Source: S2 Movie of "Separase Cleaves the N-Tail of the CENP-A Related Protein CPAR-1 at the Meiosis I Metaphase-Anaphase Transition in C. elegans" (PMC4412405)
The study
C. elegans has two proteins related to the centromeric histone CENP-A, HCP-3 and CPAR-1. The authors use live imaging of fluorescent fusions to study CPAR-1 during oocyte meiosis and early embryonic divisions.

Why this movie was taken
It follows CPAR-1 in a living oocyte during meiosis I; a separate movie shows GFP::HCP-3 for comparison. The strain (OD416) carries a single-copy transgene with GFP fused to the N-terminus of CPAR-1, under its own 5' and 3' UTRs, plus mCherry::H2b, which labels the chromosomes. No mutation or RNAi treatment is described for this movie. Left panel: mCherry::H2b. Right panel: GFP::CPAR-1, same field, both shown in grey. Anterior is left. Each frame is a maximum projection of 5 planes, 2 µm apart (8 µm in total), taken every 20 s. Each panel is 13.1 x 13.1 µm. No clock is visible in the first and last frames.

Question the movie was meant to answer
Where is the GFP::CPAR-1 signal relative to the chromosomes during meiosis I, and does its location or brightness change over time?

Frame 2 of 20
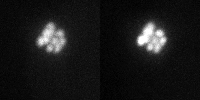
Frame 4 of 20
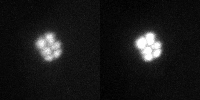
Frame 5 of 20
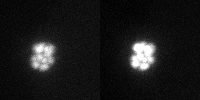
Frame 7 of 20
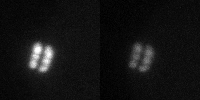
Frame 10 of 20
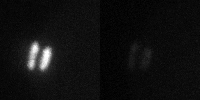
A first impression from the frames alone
Switch-like loss of N-terminally tagged CPAR-1 from all chromosomes at anaphase I onset. Seen: GFP is intense on both rows at frame 6, about two thirds lower at frame 7 and nearly gone by frame 8, while H2b stays bright and the rows part by only a few tenths of a micron. Known: separase becomes active at this point to cut cohesin. Inference: one activity acts on all six chromosomes of both sets almost together, fitting separase removal of the CPAR-1 tail; the companion movies described in the notes (C-terminal tag, E68/R71 mutant) favour cleavage. Eviction or degradation would look the same in this movie alone. A histone variant's tail could thus serve as a separase substrate and as a live readout of separase activity on chromatin.

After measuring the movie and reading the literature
Histone variant's fluorescent tail vanishes as chromosomes part
As paired chromosomes start to separate in one filmed worm egg, the fluorescent tag on the tail of the histone variant CPAR-1 disappears from both chromosome sets within about a minute, very probably because the cohesin-cutting protease separase clips off the tail, which is the main published conclusion of the source paper.

The C. elegans oocyte carries CPAR-1, a relative of the centromeric histone CENP-A, over its meiotic chromosomes. Here GFP sits at the N-terminal tail of CPAR-1 and mCherry marks histone H2b. The reader saw GFP vanish from both homolog sets as they begin to part. That is correct in this one oocyte, the only movie of its kind supplied.

Relative to H2b, GFP holds at 1.24-1.33 for five frames, is 1.22 at frame 6, then falls to 0.44, 0.17 and 0.11 in frames 7-9, while integrated H2b stays at 0.93-0.95 of its start. The rows move only from 1.29 to 1.56 um apart between frames 6 and 8. GFP is saturated before the fall, so the true loss is if anything larger. Thirds of each row fall together, though single chromosomes cannot be followed. The fall fits a half-time near 12 s whichever mask is used and with saturated pixels left out, but only two or three frames define it.

What is untested comes first for mechanism: no one has shown the cut fragment or cut CPAR-1 in vitro, and the authors say so. The comparison movies, one each, still separate the explanations. With GFP on the C-terminus the signal survives the transition, so whole CPAR-1 is neither evicted nor destroyed there. With E68L;R71Q in the tail it survives too. Neither is perfectly steady: they dim slowly to about 0.49 and 0.73 by the end, without an H2b channel. But their worst three-frame ratios are 0.82 and 0.87, against 0.09 here. Tail cleavage is the best reading. Separase as the enzyme rests on the paper's sep-1 RNAi, where retention is partial and scored in embryos, and on the required ExxR residues.

None of this is new. The source paper reports the loss, its timing, the tag-position test, the separase requirement, the site mutant and the biosensor use. Engineered histone-based separase sensors with the same readout exist in human cells and mouse oocytes.

One lead remains. GFP::HCP-3, which shares EQAR, loses about half its signal around anaphase onset in S1, faster than S3 or S4. Bleaching and focus are not excluded, and the authors already hedge that HCP-3 is not cleaved to the same degree. Ratio imaging of HCP-3 with its EQAR site mutated would settle it.

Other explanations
1. Cleavage at the same site by another protease triggered by separase: about 6%. For: no biochemistry, and the authors name an indirect route. Against: the ExxR residues are needed.
2. Eviction of whole CPAR-1: about 0.5%. For: looks the same in this movie alone. Against: the C-terminal tag stays and a two-residue tail mutant stays.
3. Degradation of whole CPAR-1: about 0.5%. For: looks the same here. Against: the C-terminal tag stays, and mbk-2, cul-2 and cul-3 RNAi had no effect.
4. Bleaching, focus loss or display rescaling: below 0.5%. For: slow dimming in S1, S3 and S4 and late H2b dimming here show some bleaching or defocus exists. Against: H2b flat over the fall, ratio flat before it, GFP background nearly unchanged.

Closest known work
Nearest: PMC4412405 (source, opened): same finding, mechanism and biosensor use. Left as new: only a decay fit from one oocyte, which is not a biological novelty.
PMC12017502 (opened, passages): H2B-mCherry-Scc1-eGFP sensor in mouse oocytes; same readout (GFP leaves chromosomes, red stays), but an artificial Scc1 linker rather than a natural histone tail.
PMC4191886 (opened, passages): same type of H2B sensor in human cells, compared with centrosomal sensors; cites the 2012 sensor papers of Shindo et al. and Yaakov et al.
PMC9577544 (opened, passages): ExxR motif in nearly all Caenorhabditis HCP-3 proteins; cites the source paper for CPAR-1 cleavage.
PMC8259991 (opened by keyword): no match for separase or CPAR-1.

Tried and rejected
Bleaching, focus, saturation and display scaling as causes. Left-right difference: a ring background gave a right/left ratio of about 1.1-1.4 after frame 7, a fitted plane cut it to 0.94-1.13, so mostly background gradient; a 9-13% excess on the right at frames 7-9 remains, not interpreted. Spread of loss along the rows: none found. Burst of released GFP: the halo only falls, 35.8 to 12.5 over frames 6-8; dilution would hide it. That separase acts over the whole chromosome surface: dropped, not resolvable here. Partial HCP-3 cleavage: only a lead. First per-row script failed and was rerun.

